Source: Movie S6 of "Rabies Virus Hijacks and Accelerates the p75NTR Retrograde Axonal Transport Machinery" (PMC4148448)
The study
The authors grow mouse embryonic (E12.5-13.5, ICR) dorsal root ganglion explants in microfluidic chambers, where axons cross narrow grooves into a separate distal compartment. They add fluorescent rabies virus (RABV) to the axon ends and film particles in the axons, comparing them with nerve growth factor (NGF) and its receptors.

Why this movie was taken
It is the two-colour recording of virus and NGF in the same axons. After two hours without serum and trophic factors, both were added to the distal compartment and incubated for 1-2 h. Green: EGFP-RABV (EGFP fused to the viral phosphoprotein P). Magenta: quantum-dot-labelled NGF. Overlapping signals look white. One merged panel of axons in the groove area; a groove typically holds 2-5 axons. Spinning disc confocal, 60x lens, one frame every 2 s; channels are taken about 100-400 ms apart. Printed clock (min:s) runs from 00:00 to 09:58. No scale bar is visible, and the side where the cell bodies lie is not marked.

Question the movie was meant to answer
How do virus and NGF particles move in the axons, and how do their positions and movements relate to each other?

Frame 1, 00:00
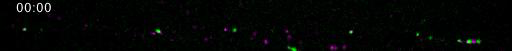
These are sensory axons from embryonic dorsal root ganglia, caught while cargo taken up at their tips travels through the grooves toward cell bodies out of view. Axonal microtubules point their plus ends toward the tip, so dynein hauls endosomes home and kinesins carry cargo outward. From other work, NGF binds TrkA and p75NTR at the terminal, is internalized, and rides back in signalling endosomes that support survival. The rabies glycoprotein can also bind p75NTR, so virus might enter by the same receptor and share these carriers; the movie tests whether the two travel together or apart.

At 00:00 both cargoes have already reached the groove segment, as discrete puncta strung along faint, unlabelled axon paths, which fits packaging in small carriers. The population is mixed: some puncta carry virus alone, many NGF alone, and a few give overlapping signal, probably virus and NGF in one endosome or in carriers too close to resolve. Several virus and NGF spots sit side by side; these may be separate carriers, or one moving carrier displaced between the two exposures. EGFP-P marks the viral core, so it cannot by itself show that the envelope is intact. Only shared movement over time will separate true co-transport from chance overlap, and this single frame gives neither speed nor direction.

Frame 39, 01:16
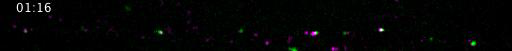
Virus and NGF are now moving together. One strongly double-labelled carrier, from the crowded group seen at 00:00, runs along its axon, halts briefly at 00:12–00:16, runs again, rests from about 00:32 to 00:56 and sets off the same way after 01:02. Its two signals largely overlap during the rest. On the move they separate along the axon, NGF ahead and virus behind, as expected if one endosome is imaged first for virus and then for NGF. That supports the earlier displacement reading for this carrier, though two tethered carriers are not excluded.

A second double-labelled carrier enters from the presumed tip side at about 00:32, passes a resting virus-rich spot and is nearly stalled from about 00:54. Cargo also moves alone: an NGF-only spot travels in the same direction in the first 40 s, and virus without clear NGF runs from about 00:02 to 00:16 and from 00:30 to 00:54. Several other virus and NGF spots hardly move. The shared heading is probably dynein-driven return to the cell body. Pauses could reflect motor detachment, opposing kinesin or obstacles, which this movie cannot distinguish.

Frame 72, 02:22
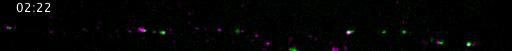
Virus and NGF are still being carried as one unit. The strongly double-labelled carrier covers roughly another third of the segment, always in the same heading. It dims during a fast stretch around 02:12–02:16 but can be followed through it. NGF clearly leads virus at 01:28, but the signals nearly coincide during a slow spell at 02:00. That again fits one endosome displaced between exposures while running. It passes one stationary virus spot at about 01:46 and a second by 02:20, and both stay behind. It shows no sign of collecting cargo on the way, though those spots may lie in neighbouring axons.

The second shared carrier was only pausing: it creeps on the same way and slows again by 02:12, its signals still together. From the tip side, a dimmer double-labelled carrier arrives after 02:02 and by 02:22 has passed the far stationary virus spot; a virus-only particle runs faster ahead of it. At the opposite end, a double-labelled carrier that had rested since 00:00 sets off after about 02:12 and reaches the edge of the segment, so resting cargo is not permanently stuck. The common heading suggests dynein-driven transport, while the uneven pace probably reflects local motor engagement or obstacles rather than an axon-wide change.

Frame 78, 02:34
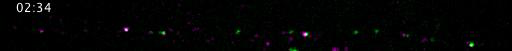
Retrograde-type traffic is now running at several speeds along the same stretch. The bright double-labelled carrier in mid-segment barely moves until about 02:26, runs, then slows by 02:34. It leaves a virus-only spot near where it had paused. That virus had been creeping tipward, reached the carrier by about 02:20 and is resolved on its far side by 02:28, so part of the overlap at 02:20–02:26 was a passing particle that the lens could not resolve.

A mainly virus-labelled particle runs faster, passing another stationary virus spot and closing on this carrier by 02:28. The dim virus signal just ahead of the carrier at 02:34 lies where that particle would be at a steady pace, so it probably overtook, perhaps in a neighbouring axon. Nearer the presumed cell body, one NGF-only carrier runs about as fast from 02:24, then slows, while the double-labelled one behind it nearly stalls with its signals coinciding.

All clear runs share one heading, consistent with dynein. Differences in motor engagement or local obstacles could explain the unequal paces. Virus thus travels both with NGF and apparently without detectable NGF.

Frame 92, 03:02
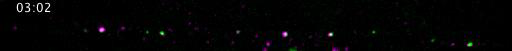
Virus now travels both in a carrier shared with NGF and in one without detectable NGF. The virus-only particle ahead of the mid-axon carrier at 02:34 runs on fast, passes a resting virus spot, slows by 02:48 and is then lost from view. This strengthens the reading that it overtook the shared carrier, which only creeps forward. Such different speeds suggest particle-by-particle motor control, if not separate axons.

Behind them, another double-labelled carrier makes a long run in the same heading, NGF leading virus, then halts by about 02:54. Its signals nearly coincide by 03:02, again as expected for one endosome imaged in sequence. It passes two resting virus spots: the first stays, but the second is missing from 02:52 onward, just as the carrier's own virus signal becomes brighter. That virus was therefore probably picked up or started moving alongside, although defocus could also explain its loss. The leading shared carrier pauses around 02:38–02:46, then resumes. All clear runs still fit dynein-driven return.

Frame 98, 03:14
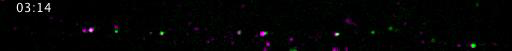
The axons keep starting and stopping individual carriers, and a few particles now also take short backward steps. The mid-segment double-labelled carrier rests until 03:10, then runs abruptly in the usual heading. Its signals largely overlap at rest and stretch out as it runs, NGF leading virus, again as expected for one endosome imaged in sequence. A dim, mainly virus-labelled particle advances unevenly away from a resting virus-rich carrier. It looks double-labelled at 03:12, but by 03:14 NGF lies beside it on an offset path, so that overlap was probably proximity and virus still moves without clear NGF.

The leading carrier creeps forward, then appears at 03:14 as an NGF-only spot ahead of a double-labelled one. Two unresolved carriers probably parted, although fission is possible.

The double-labelled carrier behind the runner shows NGF beside virus while almost still, which exposure delay cannot explain; here two neighbouring particles are likelier. From 03:10 it and the rearmost bright virus spot slip slightly backward while other resting spots hold position, so drift is unlikely. Kinesin pulling against dynein, or slack in a tether, could do this.

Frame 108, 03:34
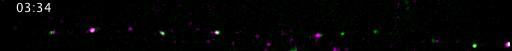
The axon's carriers are reversing and passing one another, so opposing motors probably act on each carrier separately. The double-labelled carrier that slipped backward at 03:14 keeps going until about 03:20, pauses, then runs forward from 03:24. Nearby virus hardly moves, so this looks like a true reversal, probably kinesin giving way to dynein. A virus-only spot trails this carrier at 03:30 and is apparently left behind by 03:34.

The mid-segment carrier passes a dimmer, resting double-labelled one between 03:24 and 03:28. Both are resolved afterward, so they did not stay fused. The runner then slows, its signals nearly coinciding; the dim one later fades from view.

Farther ahead, the NGF-only carrier moves on while its former double-labelled neighbour stays put, supporting two separate carriers. A virus-only particle passes that neighbour, catches the NGF carrier and overlaps it from 03:30. Overlap can thus arise between cargoes that arrived separately; fusion and mere proximity cannot yet be told apart.

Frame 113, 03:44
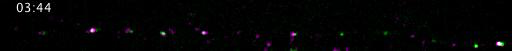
Virus and NGF again travel together, but the axons still control each particle separately. A double-labelled carrier runs past mid-axon with NGF ahead of virus, leaving a virus-only spot behind, then slows from about 03:40. Its signals close up at 03:42, again as expected for one endosome imaged in sequence. Another bright carrier arrives from the tip side and stalls by 03:40. Some virus stays offset behind its NGF at rest, which exposure delay cannot explain, so it may hold two neighbouring particles.

The virus that overlapped the leading NGF carrier now creeps forward with it, favouring attachment or a shared compartment, though this slow movement does not prove fusion. The mid-segment carrier advances, then stalls with less virus signal as a faint virus spot appears ahead at 03:38; two unresolved particles probably separated.

One virus-only particle drifts backward while nearby virus holds still, so kinesin probably moves virus without detectable NGF too.

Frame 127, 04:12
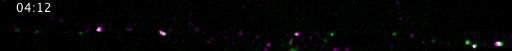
The axon's motors now separate some virus and NGF cargoes while bringing others together. In the leading virus–NGF pair, both move forward by 03:54, but NGF probably goes farther and virus stalls behind it. This weakens my earlier suggestion of attachment or a shared compartment.

Farther back, a double-labelled carrier runs in the usual heading from about 03:54, NGF ahead of virus, and dims as it nears a resting, virus-rich carrier. That carrier gains NGF signal by 04:08, so the runner probably stopped there; docking, fusion and simple overlap look alike.

Toward the tip, a virus-only particle appears beside the stalled bright carrier at 04:08 and passes a slower double-labelled spot by 04:12, on a slightly offset path.

Two other virus-only particles step in opposite directions, and an NGF-rich carrier between them and mid-axon jitters without net progress. This rules out uniform drift and suggests local motor competition or tethering.

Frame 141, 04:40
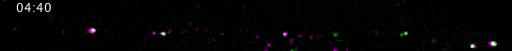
The virus–NGF carrier that stopped at the resting, virus-rich carrier leaves again by 04:16 in the usual heading, and the virus-rich one stays put with less NGF signal. Their overlap was therefore mostly proximity or brief contact, not lasting fusion. The runner slows and reaches the stalled, NGF-rich leading carrier by 04:36. By 04:40 a single, larger double-labelled spot has moved forward and nothing remains at the resting site, so both apparently left together. They could be fused, tethered or just moving close together.

Nearer the tip, the virus-only particle pauses from about 04:16 to 04:22, passes a resting virus spot and stops beside another by 04:40, where it gains faint NGF signal, possibly from a neighbouring NGF spot. The mid-axon NGF-rich carrier runs forward until 04:26, then stalls. A dim virus spot probably travels toward the tip past these carriers, which would suggest kinesin-driven movement, but its identity between frames is uncertain.

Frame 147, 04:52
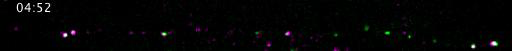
The leading pair shows that its two carriers travel together without fusing. The single larger spot of 04:40 advances in the usual heading, resolves briefly at 04:42 and clearly from 04:46, then slows after 04:48 as two carriers on slightly offset paths: one with strong virus and NGF, followed by one rich in NGF. Full fusion now looks unlikely; a tether, or chance proximity on neighbouring tracks, remains possible.

Nearer the tip, the bright virus-only particle leaves its neighbour and runs in the usual heading to 04:46, pauses, then steps backward by 04:52. The nearby NGF stays behind, so their overlap at 04:40 was probably proximity. The dimmer virus neighbour creeps tipward instead, arguing for separate motor control.

Behind the resting virus-rich carrier, a dim particle runs tipward from about 04:42, hesitating near 04:50. It shows both signals at 04:48–04:50, so kinesin probably carries some virus and NGF outward together, though nearby resting NGF makes its overlap at other times uncertain.

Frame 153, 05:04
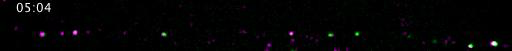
Kinesin is now probably carrying virus and NGF outward in one carrier, which strengthens the tentative reading at 04:52. The dim tipward particle runs on steadily and passes the nearly still NGF-rich mid-axon carrier between 04:56 and 04:58 without taking it along. By 05:04 it has reached a resting virus spot. NGF lies on its tipward side at 04:54 and 04:58–05:00, so the offset reverses with the heading, as expected for one endosome imaged first for virus and then for NGF.

Meanwhile, the bright virus-only particle resumes slower travel in the usual heading. The two approach each other, arguing for separate motor control.

The leading pair separates: the double-labelled carrier runs ahead while its NGF-rich partner stays put. This corrects my view that they travel together; any tether was temporary, or they were merely close. An NGF-only spot becomes clear between them by 05:04, probably a fast carrier that overtook the partner, though fission is possible.

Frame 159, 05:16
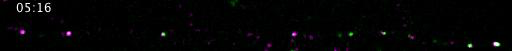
The axons show both motor directions at once, and kinesin-type travel probably moves a shared cargo past other virus. The tipward double-labelled carrier leaves the resting virus spot by 05:06, merges optically with the bright virus-only particle at 05:08 and emerges beyond it at 05:10, so neither encounter captured it. It stalls from about 05:12. A dim NGF spot approaches from the tip side at 05:10. This probably explains why NGF becomes strong at 05:12 and lies on the cell-body side of virus at 05:14: two carriers crossed there, although a brief back-step between exposures is possible.

The two virus-only particles it passed converge: the brighter one steps tipward, then turns toward the usual heading, while the dimmer one, previously resting, creeps tipward.

The leading double-labelled carrier moves on, fastest after 05:14, possibly leaving a faint virus spot behind. The NGF-only spot catches it by about 05:14 and is then unresolved, having probably merged with or overtaken it. Their NGF-rich partner slips slightly tipward until about 05:08, then resumes in the usual heading.

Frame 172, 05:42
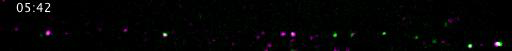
NGF is now probably travelling without detectable virus, past several virus particles that stay behind. Between 05:16 and 05:20 an NGF carrier seems to leave one virus spot near the tip side and overlap the stalled tipward carrier; by 05:24 NGF lies ahead. The stalled carrier keeps its virus and a weaker NGF signal, so only part of the overlap there was a passing neighbour and a shared cargo remains likely. NGF then runs in the usual heading, slows, and has apparently passed the stationary NGF-rich mid-axon carrier by 05:42, although a second NGF spot at 05:28 makes its identity uncertain.

The two converging virus-only particles overlap at 05:24–05:28, then separate. By brightness they swapped places, so contact did not fuse them.

The leading double-labelled carrier leaves the field toward the presumed cell-body side at about 05:20. Its NGF-rich partner follows only in short advances and rests from 05:34, again suggesting separate motor control.

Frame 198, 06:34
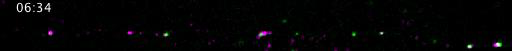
Axonal motors move NGF and virus separately here and bring them together only briefly. The NGF carrier that had passed mid-axon keeps going in the usual heading and passes the resting virus-rich carrier between 06:16 and 06:26 without visibly taking virus along. This strengthens the 05:42 reading of transport without detectable virus, consistent with dynein.

The NGF-rich mid-axon carrier creeps until about 06:08, runs, then stalls from 06:16. A faint virus spot stays near its resting site, so some of its earlier virus signal was probably a neighbour's. Behind it, the bright virus-only particle accelerates after 06:00. A small NGF carrier first gets ahead of it but is overtaken between 06:16 and 06:26. By 06:34 all three crowd together, with virus on the cell-body side. They arrived separately at different speeds, so this looks like congestion or a shared obstacle; attachment or fusion is unproven.

Near the tip, a dim NGF-only spot creeps tipward, probably kinesin-driven, while bright double-labelled carriers stay put.

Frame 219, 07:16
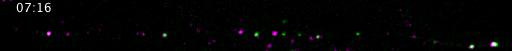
The crowded virus and NGF carriers in mid-axon separate, so their contact at 06:34 was temporary and not lasting fusion. From 06:48 the NGF-rich carrier slips slowly tipward while the bright virus particle barely moves. A smaller NGF carrier emerges from the crowd at about 06:42 and creeps in the usual heading; another NGF spot leaves ahead of it at 06:36 and soon fades. Opposing displacements in one short stretch rule out drift and suggest separate motor control. A faint virus-only spot appears beside the bright virus at 07:02, overlaps the NGF-rich carrier at 07:08 and is tipward of it by 07:16, so it passed without being captured.

The carrier that had travelled tipward and parked at 05:12 now reverses: it starts at about 06:34, runs in the usual heading until 06:50, passing a resting virus spot, and stalls. Dynein probably takes over from kinesin on the same cargo. Its signals coincide at the new stop, where NGF is stronger than while it was parked, so a further NGF carrier may have joined or overlapped it.

The NGF carrier without detectable virus runs on, overlaps the resting NGF-rich carrier around 06:56, emerges ahead and is out of view by 07:16, consistent with dynein.

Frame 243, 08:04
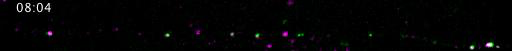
A shared virus–NGF carrier now travels through the mid-axon crowd without taking anything along, consistent with dynein driving one endosome holding both cargoes. From tipward of the crowd at 07:16, it probably overlaps a resting virus spot around 07:32, emerges beside the NGF-rich carrier by 07:40, and passes the bright virus particle between 07:48 and 07:56. Virus and NGF stay largely together, while the particles it passes remain behind. Those particles therefore do not block the route, although the carrier could be using another track or a neighbouring axon.

The smaller NGF carrier creeps until about 07:32, then advances unevenly in the usual heading without detectable virus. The NGF-rich carrier keeps slipping tipward. The faint virus-only spot also continues tipward, confirming that it passed that carrier, then stops just beyond the resting virus; the two remain resolved, so they did not fuse. Nearer the tip, another virus-only particle creeps steadily tipward, probably by kinesin, though slow axoplasmic movement is possible.

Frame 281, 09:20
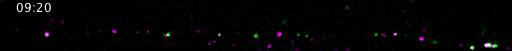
Sensory axons now bring fresh cargo from the tip side while most mid-axon carriers move back and forth. A double-labelled carrier sets off from beside the bright resting ones by about 08:42, passes the resting dim virus spot at 08:54 without taking it along, and pauses from about 08:58. A bright NGF-rich carrier, entering from the tip side at about 08:42, closes the gap by 09:08. The double-labelled one then runs on while the NGF-rich one stalls. Lead and speed thus change with each carrier's pauses, and both probably use dynein. Another double-labelled carrier creeps up to the stalled bright ones near the tip.

An NGF carrier without clear virus crosses most of the segment from about 08:10 to 09:08, passing resting virus, the NGF-rich mid-axon carrier and the shared carrier without visibly collecting virus. That shared carrier, which had crossed the crowd, advances until 08:30, then oscillates without net progress. Its virus and NGF stay together through these small reversals, strengthening the case for one endosome or a firm tether. The NGF-rich carrier ends its tipward slip: it jumps forward by 08:42, returns by 09:08, then advances again while nearby virus holds still, consistent with opposing motors.

The two neighbouring virus-only particles overlap around 08:30–08:42, then resolve again, so contact did not fuse them.

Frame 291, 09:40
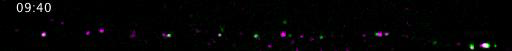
Overtaking without capture continues near the tip side: the bright NGF-rich carrier catches the double-labelled one that had outpaced it. The double-labelled carrier advances until about 09:30, then stalls. The NGF-rich carrier runs fast in the usual heading, overlaps it around 09:34, emerges ahead by 09:36 and reaches a resting virus spot by 09:40. The two separate again, so their overlap was proximity or brief contact, not fusion; whether the new overlap with virus lasts is unknown.

In mid-axon, the two virus-only particles now part, one creeping in the usual heading and one tipward, while neighbouring virus holds still. An NGF-only spot passes the tipward one between 09:30 and 09:34. The large NGF-rich carrier slips tipward again, consistent with continuing motor competition.

Farther toward the presumed cell-body side, two NGF-only carriers advance unevenly, and another probably follows, while the virus-rich carrier stays behind. NGF transport, probably by dynein, thus continues without detectable virus.

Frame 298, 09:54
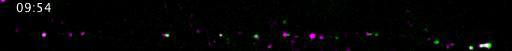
The axon's motors carry NGF past resting virus without collecting it, which answers the question left open at 09:40. The bright NGF-rich carrier overlaps that virus only until about 09:42, leaves it by 09:44, runs fast in the usual heading until about 09:50, then slows. The double-labelled carrier reaches the same virus by 09:48 and edges ahead by 09:54, leaving it behind too.

Farther on, a virus-only particle runs tipward until about 09:44, probably by kinesin, then stops. The NGF-rich carrier passes it, and so does a smaller NGF carrier: the virus looks double-labelled at 09:50, but the two separate by 09:52. That overlap was passing traffic, not shared cargo.

Near the tip, a virus-only particle emerges by 09:42, runs without detectable NGF in the usual heading, and slows against a resting virus spot. Ahead, the two NGF-only carriers advance, then almost stall. These unequal paces again suggest motor control carrier by carrier.

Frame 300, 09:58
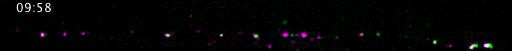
The axons end the movie still controlling each carrier separately. The bright NGF-rich carrier barely moves until 09:56, then jumps in the usual heading toward the mid-axon group, consistent with dynein re-engaging. The double-labelled carrier behind it continues past the resting virus and slows. Its signals, offset at 09:54, coincide at 09:58, again as expected for one endosome imaged in sequence. In mid-axon, a virus-only spot that had touched the stalled NGF-rich carrier separates tipward by 09:56, so that overlap was proximity.

Near the tip, one carrier apparently leaves the bright cluster and joins the resting double-labelled one ahead. A virus-only particle there looks double-labelled at 09:58, probably from arriving NGF, but the recording ends before this can be tested.

Overall, virus and NGF share some carriers over long runs, probably in common endosomes, but each also travels without detectable signal from the other, and many overlaps are transient. The movie cannot identify the receptor or establish fusion.

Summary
Sensory axons carry virus and NGF taken up at their tips in small carriers. Most long runs share one heading, presumably toward the cell bodies and driven by dynein. At 00:00 the groove segment already holds virus-only, NGF-only and double-labelled puncta, and within the first minute all three kinds move. By 01:16 a shared carrier has run, paused and resumed. Its signals separate during runs and nearly coincide at rest, as expected for one endosome imaged first for virus and then for NGF. Between 03:14 and 03:34 another double-labelled carrier slips backward, then runs forward, probably as kinesin and dynein compete. From about 04:44 to 05:12 a dim, probably double-labelled particle travels tipward, although part of its overlap was passing NGF. It parks for about 80 s, then reverses and runs in the usual heading at 06:34–06:50. From 06:34 to 07:16 virus and NGF carriers crowd together and then part, and by 08:04 that reversed carrier crosses their stretch without collecting anything. Fresh cargo arrives from the tip side from about 08:42, and stop-and-go traffic continues until 09:58.

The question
The movie answers this partly. Virus and NGF both move in runs broken by pauses and reversals, mostly in one heading. Some travel together: the shared carrier of 00:12–02:22 and the one that crosses the mid-axon crowd at 07:22–08:30 keep both signals through runs, pauses or reversals, which makes chance overlap unlikely. Each also moves without detectable signal from the other: virus at 00:30–00:54 and 02:14–02:48, NGF at 05:42–06:26 and 08:10–09:08. Many overlaps are transient, as at 04:52–05:04 and 09:40–09:54, so a single white spot does not prove co-transport. The movie does not establish a common receptor or fusion, nor the proportion or speed of co-transport, and unlabelled NGF could hide in "virus-only" carriers.

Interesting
1. Virus without detectable NGF can outpace a shared carrier, apparently overtaking one at 02:26–02:36. Its carriers might recruit motors differently, for example through another receptor. Confidence is low, because this is one event and possibly a neighbouring axon. Test: track many particles in single axons with labelled p75NTR and TrkA, and compare speeds.

2. Some virus rests for minutes while other carriers pass (02:22, 06:26, 09:44). It may lack active motors, be tethered, or sit outside the axon. Confidence is high that it rests, low about why. Test: quench surface signal, stain for dynein, and image microtubules alongside.

3. Outward movement is not final. One probably shared carrier goes tipward until 05:12, parks, and runs back the other way from 06:34, and several virus-only particles move tipward (03:44, 07:16–08:04, 09:40–09:44) while neighbouring virus holds still. Kinesin and dynein may both sit on one virus carrier. Confidence is moderate to high for the movements, moderate that NGF was aboard throughout, low for the motors. Test: inhibit kinesin-1 or dynein acutely, mark axon polarity, and ask how often particles reverse.

